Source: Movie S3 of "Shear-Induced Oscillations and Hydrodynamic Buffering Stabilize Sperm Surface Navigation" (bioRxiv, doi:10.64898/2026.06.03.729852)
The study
The authors film bovine sperm in a microfluidic chamber 197 µm high, with a syringe pump driving flow through it. They vary the flow strength from zero to near-wall shear rates of about 50 per second, track rolling sperm near the flat wall, and compare their motion with a simple mechanical model.

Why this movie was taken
It is the strong-flow example; Movies S1 and S2 show no flow and weak flow. It is label-free phase contrast, in a single panel. The view is of the wall plane: x runs right, along the flow (arrow), and z runs down; the wall-normal direction y is not seen directly. How sharp a head looks depends on its distance from the focal plane. Blue and yellow lines appear to be tracks of individual sperm; neither they nor the white box are explained. The printed clock runs from 0 to 3100 ms, over 63 frames (about 50 ms apart). Scale bar 100 µm. The exact flow speed is not stated for this file.

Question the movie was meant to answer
How do sperm near the wall move and orient in strong flow, and does the head's distance from the wall change over time?

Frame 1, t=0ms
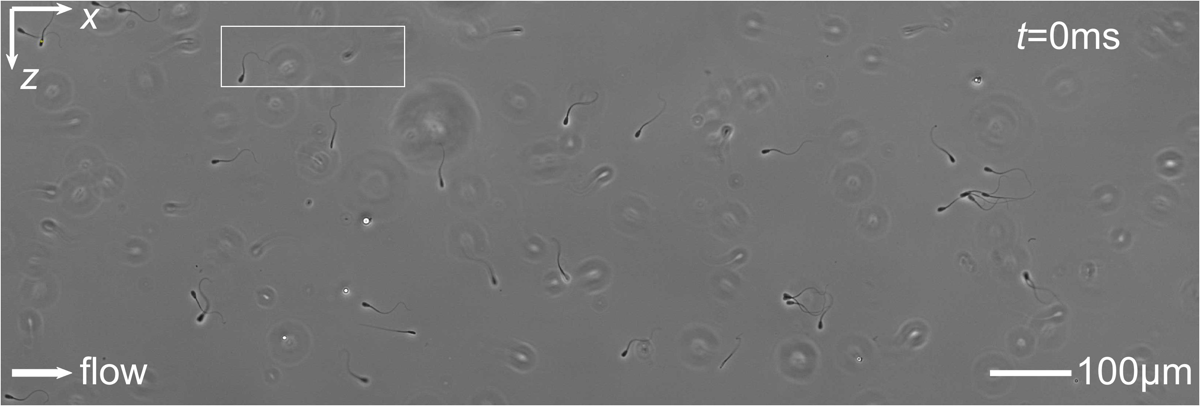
Each bovine sperm is a self-propelled cell: a flattened head carries the DNA, a mitochondria-packed midpiece lies behind it, and dynein motors slide the microtubules of the long flagellum to send bending waves toward its tip. The beat is not perfectly planar, so a free sperm typically rolls about its long axis as it swims. Sperm also tend to accumulate at surfaces. Near a wall, fluid moves faster with height, and in other work this shear swings the tail downstream and turns the head upstream (rheotaxis), often with a sideways drift attributed to the chirality of the beat. Strong shear may instead carry cells downstream or disturb their hold on the wall, which is what this experiment probes.

At the start, a subset of sperm lies close to the focal plane, presumably near the wall, with dark, crisp heads and curved flagella. The many blurred, ringed bodies are probably cells or debris at other depths. Orientation is mixed: some sperm, including several in the cluster in the close-up, have heads upstream and tails trailing downstream, but many point across the flow, mostly toward +z, and a few face downstream. The clustered cells may be stuck to each other or the wall. One frame cannot show swimming, rolling or drift.

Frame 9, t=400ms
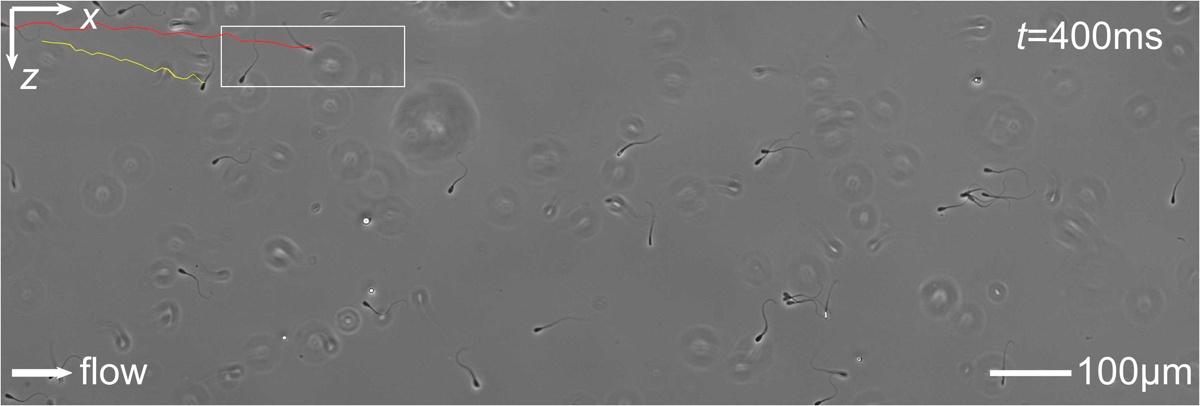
Shear flow now dominates transport: free sperm near the focal plane are swept downstream far faster than they swim (about 150 µm/s in the authors' no-flow example; about 70 on average for bull sperm in other work, PMC4031982). One tracked cell, pointing mainly toward +z, travels about 200 µm in 400 ms. The other faces downstream and covers 350 µm in 300 ms, starting near 1,200 µm/s. Propulsion cannot explain that gap, so it probably rides higher, in faster fluid. Its head is pale from 100 to 250 ms and dark by 350 ms as it begins to slow, which fits a head sinking toward the wall and the focal plane, though rolling may contribute. Both also shift toward +z, and the slower cell's +z heading suggests its own propulsion drives this.

Heads do not hold one orientation. Downstream of the cluster, a passing sperm first faces obliquely downstream, then swings across the flow to point toward +z and slightly upstream. Its head flashes bright and darkens again within about 50 ms; a flattened head rolling could do this, so one flash does not measure wall distance.

The clustered sperm stay put while their tails flex, which supports adhesion. Their upstream-facing heads therefore reflect tethering and do not demonstrate free rheotactic swimming.

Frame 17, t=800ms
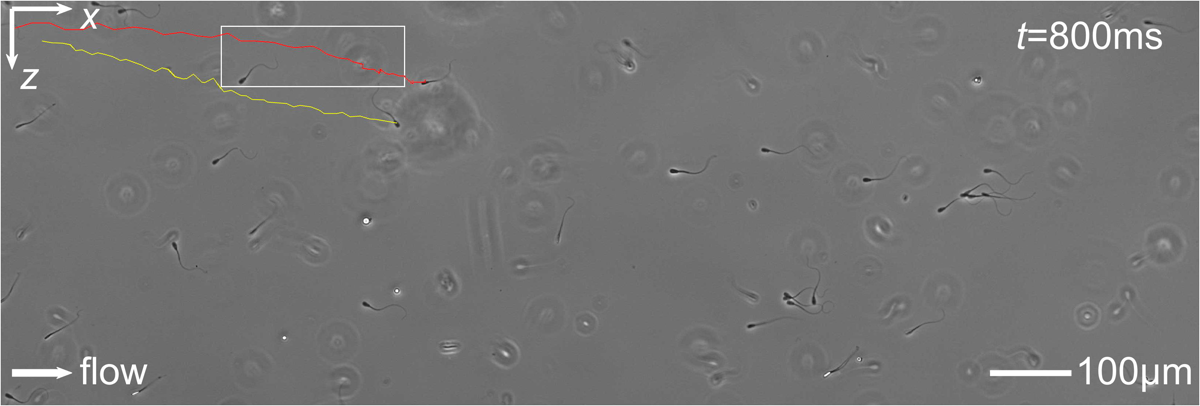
The two tracked sperm have now separated in behaviour, showing that transport depends on how each cell sits in the shear. The formerly faster one turns from obliquely downstream, through pointing across the flow, to facing upstream with its tail trailing, all within about 250 ms. Its downstream speed falls from roughly 800 to 250 µm/s. Reversing its own propulsion, at about 150 µm/s, would remove less than 300 µm/s, so the head has probably also moved nearer the wall, into slower fluid; at a shear of 50 per second or less, the remainder means a drop of about 5 µm or more. Even facing upstream, it is still carried downstream. Its head flashes bright at 500 ms and again at 700–750 ms beside a straight-looking tail, as expected if a flattened head and a nearly planar beat roll edge-on.

The other cell tips the opposite way, from +z to obliquely downstream, and overtakes in speed, rising from about 450 to 600–700 µm/s. Propulsion explains perhaps 100 µm/s of this, so it may also have risen slightly. It advances toward +z at roughly 130 µm/s, close to the no-flow swimming speed, supporting self-propelled sideways drift.

The sperm in the boxed region, pointing obliquely upstream, holds its position while its tail flexes, consistent with tethering.

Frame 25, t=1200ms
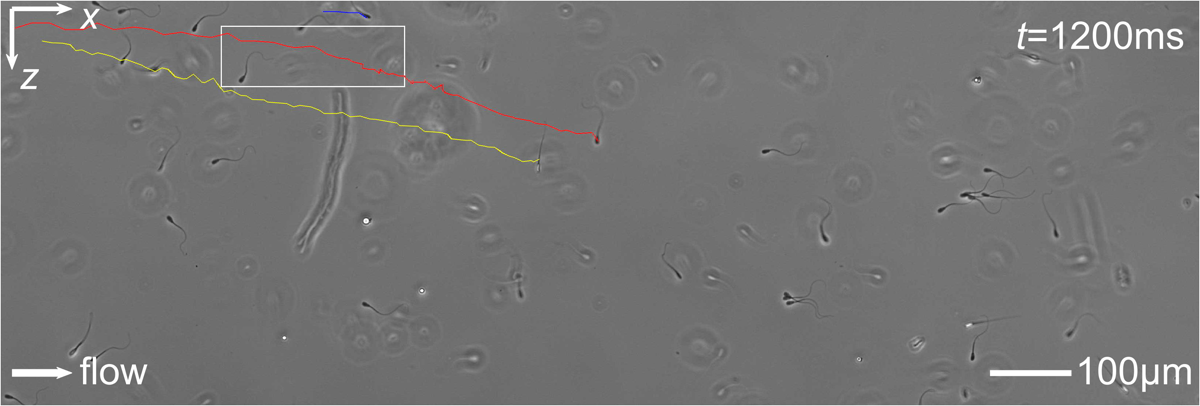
Upstream orientation proves temporary for the sperm that had turned into the flow. From 800 to 1200 ms its body swings back across the stream until its head points toward +z, and its downstream speed climbs from about 250 to 800 µm/s. Losing upstream propulsion explains perhaps 150 µm/s of that gain. At a shear of 50 per second or less, the rest would need the head to rise by about 8 µm or more into faster fluid, though height is inferred from speed here, not seen.

Its neighbour does the reverse more gently: it swings from obliquely downstream back to +z and slows from about 600 to 350 µm/s. The turn accounts for roughly 100 µm/s, so the rest hints that it sank a few micrometres toward the wall. Both cells advance toward +z, at roughly 185 and 110 µm/s respectively, consistent with swimming across a stream that carries them downstream.

Several other sharp, drifting sperm also point toward +z, so crossflow alignment looks common. One newly tracked cell faces obliquely downstream and travels near 750 µm/s, its propulsion adding to the flow. The clustered and boxed sperm stay anchored while their tails flex.

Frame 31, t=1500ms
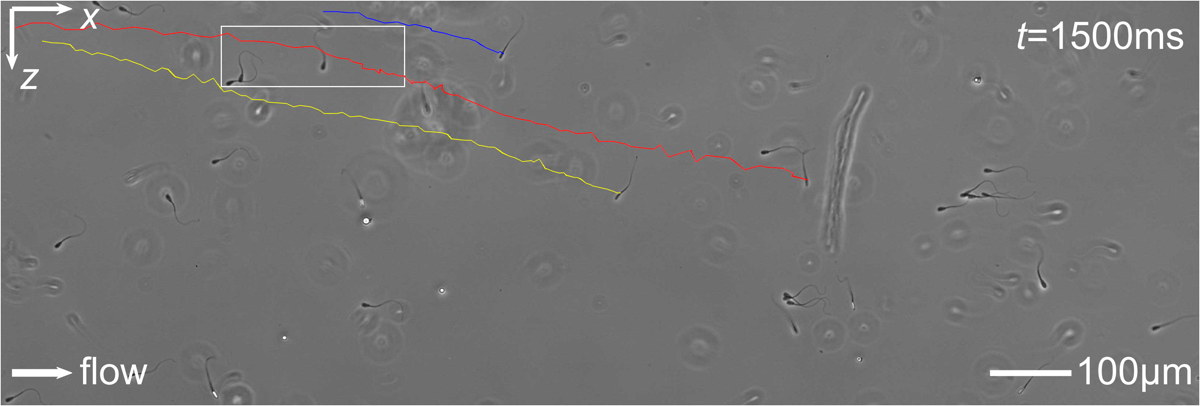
The newly tracked sperm repeats the slow-and-turn reversal: it turns from obliquely downstream to +z and obliquely upstream, and its downstream speed falls from about 750 to 350 µm/s. The turn explains perhaps 200 µm/s of that drop, so the head has probably also sunk into slower fluid, by some 4 µm or more if shear is at most 50 per second.

The two older tracked cells differ widely. The leader points toward +z, then slightly downstream, and averages about 870 µm/s, reaching roughly 950 before slowing to 600 at the end. The other leans obliquely upstream from about 1400 ms and averages only 330 µm/s. Heading accounts for about 100 µm/s of that gap, so they probably sit at different heights. All three advance toward +z at about 140–160 µm/s, which makes sideways swimming look robust even while the flow carries them downstream.

A large, defocused fibre sweeps past near 2000 µm/s, consistent with much faster fluid at a different depth. The slower cell carries on unchanged, while the leader's slowing coincides with its passage, so a disturbance cannot be excluded. Both older cells' heads brighten briefly at 1350 ms, which rolling of a flattened head can explain. The leader's stays thin and pale to 1400 ms, during its fastest travel, so added height may contribute.

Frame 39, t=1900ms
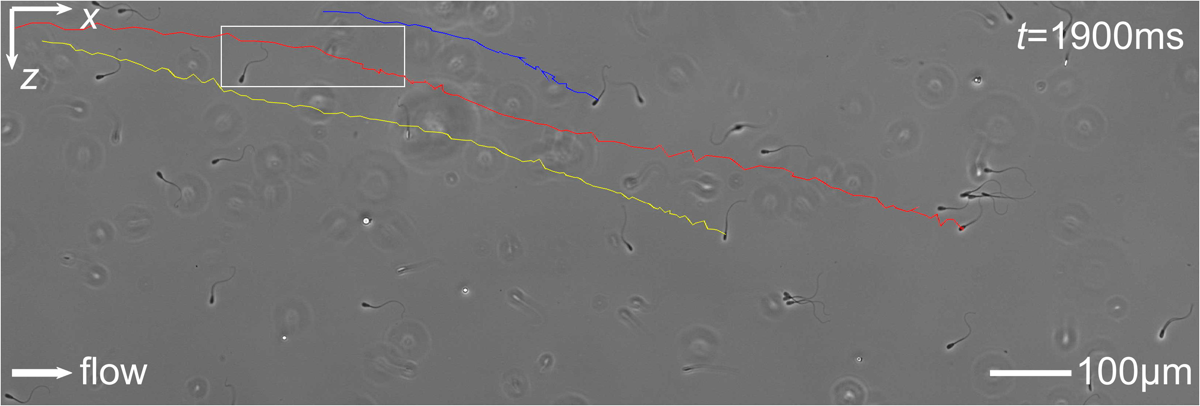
The sperm leading downstream now repeats the slow-and-turn pattern, its second such episode. Its head swings from pointing toward +z and slightly downstream to pointing obliquely upstream, and its downstream speed falls from about 600 to 400 µm/s. At a swimming speed near 150 µm/s, that turn could explain most of the drop, so little further sinking is needed within this interval. For most of this slow stretch its head looks dark and crisp, as expected near the focal plane. It ends beside the anchored cluster, whose touch or drag might contribute, although slowing began before it arrived.

The other two tracked cells are in slow phases too. Both lean obliquely upstream, by roughly 25–40° from +z, while travelling at about 250–350 µm/s. The lower one swings back to +z and reaches about 400–450 µm/s; the upper one stays tilted but jumps to about 550 at the end. All three tracked cells still advance toward +z at about 130–155 µm/s. An untracked sperm facing obliquely downstream overtakes the upper cell at about 1000 µm/s. That gap exceeds what propulsion allows and points to a higher position. The clustered sperm stay anchored, tails flexing.

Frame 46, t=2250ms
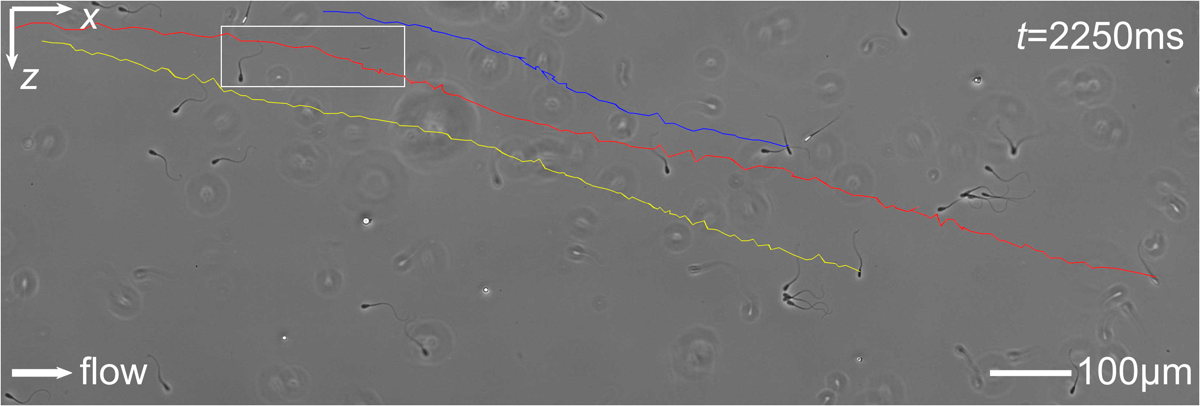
The leading sperm escapes its slow, upstream-facing phase, so this episode is transient too. It passes the anchored cluster without sticking, and its head swings from obliquely upstream, through +z, to slightly downstream. Its downstream speed climbs from about 400 to 800–1000 µm/s. The turn explains perhaps 200 µm/s, so the head has probably risen; at a shear of 50 per second or less, the rest would need about 5 µm or more. Its head, dark and crisp until 2100 ms, stays pale from 2150 to 2250 ms as it accelerates. That fits leaving focus as well as rolling, and it lasts longer than the one- or two-frame flickers in the authors' no-flow and weak-flow examples.

The upper tracked sperm makes the same swing, from obliquely upstream to slightly downstream, and accelerates from about 500 to 650–750 µm/s. Its head turns thin and grey from 2000 to 2150 ms, then dark again. The lower one keeps near +z and gains only about 100 µm/s. A pump surge could speed up all three, but a slow bright particle upstream of them drifts steadily at about 70–80 µm/s, arguing against one. All three still advance toward +z at roughly 130–175 µm/s.

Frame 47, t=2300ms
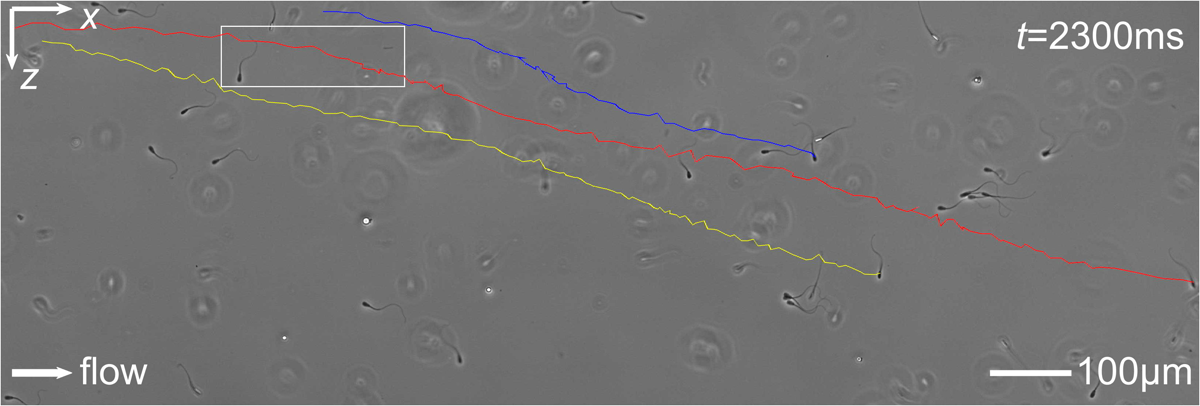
The leading sperm keeps riding fast fluid, and its head now shows that rolling is superimposed on any change in height. It travels at about 950 µm/s, still pointing mainly toward +z and slightly downstream, yet its pale, bright-centred head has turned dark within 50 ms. A change this quick, with no clear drop in speed, fits a flattened head turning as the cell rolls, although a small height oscillation could contribute. Head contrast in a single frame therefore does not read height; sustained paleness together with speed is the better clue.

The other tracked sperm also stay aligned across the flow, at about 650 and 500 µm/s, with sharp, dark heads. All three still advance toward +z, so sideways swimming persists at different downstream speeds, although one 50 ms step is too short to time it. The anchored sperm hold position as their tails flex. The leading cell is now at the edge of the field, so whether it slows again will probably not be seen.

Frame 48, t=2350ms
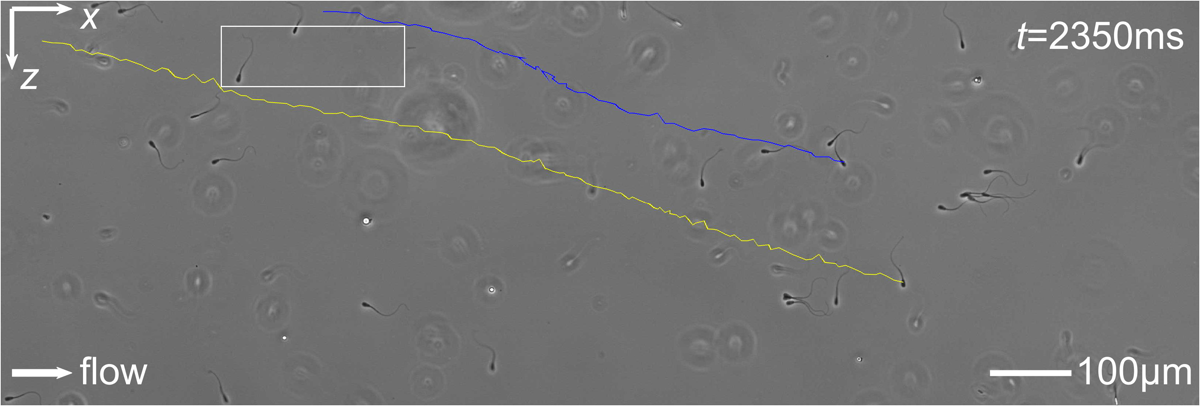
Head rolling and crossflow swimming continue, and two untracked sperm give clear rolling evidence. One, just upstream of the leading remaining tracked cell, changes from a thin, faint head to a dark oval within 50 ms. The other, near the second tracked cell, switches from a narrow, bright head to a dark, broad one. Both fit a flattened head turning between edge-on and face-on views, and both keep their sharp outlines, though height change is not excluded.

The second of these faces obliquely upstream and drifts downstream at only about 300 µm/s, while its tracked neighbour, pointing toward +z and slightly downstream, moves at about 700. Heading and propulsion probably explain up to 200 µm/s of that gap, so the upstream-facing cell probably sits a few micrometres lower, in slower fluid. The other tracked cell travels at about 600 µm/s.

Both remaining tracked sperm still advance toward +z, at roughly 135–225 µm/s. The former leader has left the field, so its outcome is lost. The anchored groups stay put, tails flexing.

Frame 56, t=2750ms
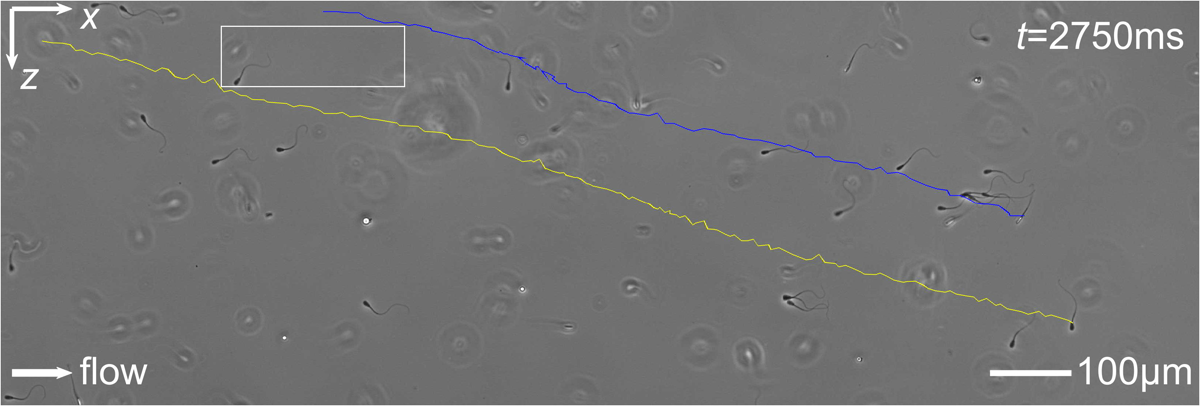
The upper tracked sperm now goes through the slow-and-turn episode seen in other free cells, so its height above the wall is probably falling again. Its head swings from +z and slightly downstream to +z and obliquely upstream, while its downstream speed falls from about 700 to 350–450 µm/s. That turn should cost about 150 µm/s or less. At a shear of 50 per second or less, the remainder suggests a drop of about 3 µm or more. The lower tracked sperm, pointing slightly downstream until about 2550 ms and then near +z, keeps to roughly 500–550 µm/s, which argues against a weaker pump flow.

The slowing cell crosses the anchored cluster without sticking. Its first clear loss of speed comes as it reaches the cluster, so contact could add drag, but slowing continues after it has passed. Both tracked cells still advance toward +z, averaging about 165 and 125 µm/s.

Head rolling remains evident: a slower, upstream-facing sperm behind the upper tracked cell has a head that turns from dark to narrow and bright, then dark again within 150 ms, without lasting loss of focus. The upper tracked head also turns pale and bright at the end.

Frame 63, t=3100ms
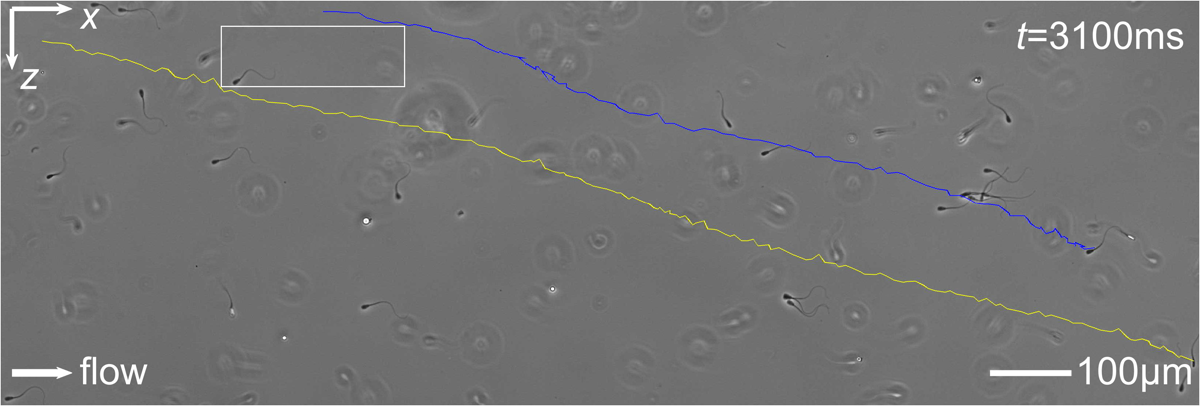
The upper tracked sperm goes deeper into its slow phase as it turns into the flow. Its head swings from +z and obliquely upstream to mainly upstream, its downstream speed falls from about 300 to 200–250 µm/s, and its +z advance drops from roughly 200 to 50–80 µm/s, as expected if sideways travel is self-propelled. Its head, pale in some frames up to 2850 ms, stays dark and crisp from 2900 ms, consistent with lying close to the focal plane. The turn alone could explain most of this further slowing, so any additional sinking is uncertain.

A blurred sperm with a similar oblique upstream heading overtakes it at about 1000 µm/s. This pairing of defocus with speed is the clearest evidence here that height, more than heading, sets transport.

The lower tracked cell keeps near +z but slows from about 530 to 380 µm/s, perhaps by sinking slightly; a slow bright particle does not slow over the same time, arguing against weaker flow. The lower cell's head alternates dark and bright or pale, consistent with rolling. Anchored sperm stay put. The movie ends before showing whether the upper cell rises again.

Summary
Each free bovine sperm propels itself with a beating flagellum while near-wall shear carries and turns it. Three tracked cells were swept downstream at about 200–1,200 µm/s, against a swimming speed near 150 µm/s in the authors' no-flow example. They nevertheless kept heads roughly toward +z for much of the time and usually advanced that way at 110–180 µm/s, so their own swimming probably supplies the sideways motion.

Headings did not settle; they swung back and forth about +z. Two cells repeatedly slowed while turning obliquely or fully upstream: one near 600–850 and 1750–2000 ms, another near 1500–1800 and again from 2750 to 3100 ms. Both recovered from their first episodes, and the first cell from its second too, as the head swung back across the flow. The third cell swung less, tilting downstream while faster (near 800 ms) and upstream while slower (near 1600 ms), and averaged about 470 µm/s downstream. Heads flickered between dark and bright or narrow within 50–150 ms, consistent with rolling of a flattened head. Anchored sperm kept their places and flexed their tails, which supports head attachment.

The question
Motion and orientation are clear: near-focus free sperm move downstream and toward +z, with headings that oscillate about the crossflow direction. They neither hold the upstream course seen in the weak-flow movie nor circle as without flow. Upstream facing in anchored cells is not free rheotaxis.

The head's distance from the wall very probably changes over time, by several micrometres or more. Speed changes exceed what propulsion allows, as at 400–600, 800–1200 and 1900–2250 ms, and a blurred sperm at the end runs about four times faster than a crisp one with a similar heading. Sharpness gives partial support: the first cell's head was pale in about half the frames above 750 µm/s and rarely below, staying pale for three or four frames in a row. But brief flicker also occurs in the no-flow and weak-flow movies, lasting one or two frames, and the third cell showed no link between sharpness and speed. Rolling therefore confounds single-frame contrast, and height itself is unmeasured. Too few cycles are shown to fix a rhythm.

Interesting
1. All three tracked cells drift toward +z. This could reflect a shared handedness of flagellar beat and rolling acting in shear. The drift is clear; the cause is moderately likely, since only three cells were followed and selection is possible. Reverse the flow, image the opposite wall, and compare immotile sperm.

2. Turning upstream recurs together with slowing, roughly 1.1–1.4 s apart in two cells, and the third shows a milder version. Heading and height may be coupled, perhaps by shear tipping the head toward or away from the wall. Confidence is fairly high for the coupling and low for a regular period, because no cell completes more than two slow episodes. Three-dimensional holographic tracking of head and flagellum would test it.

3. Anchored sperm keep flexing their tails, while two tracked cells pass or cross the anchored cluster without sticking. Stickiness may differ between sperm, for example with membrane or acrosome state, or contact may be too brief or too high above the wall. Anchoring is well supported; the cause is a guess. Compare wall coatings, and stain acrosomes while measuring attachment.

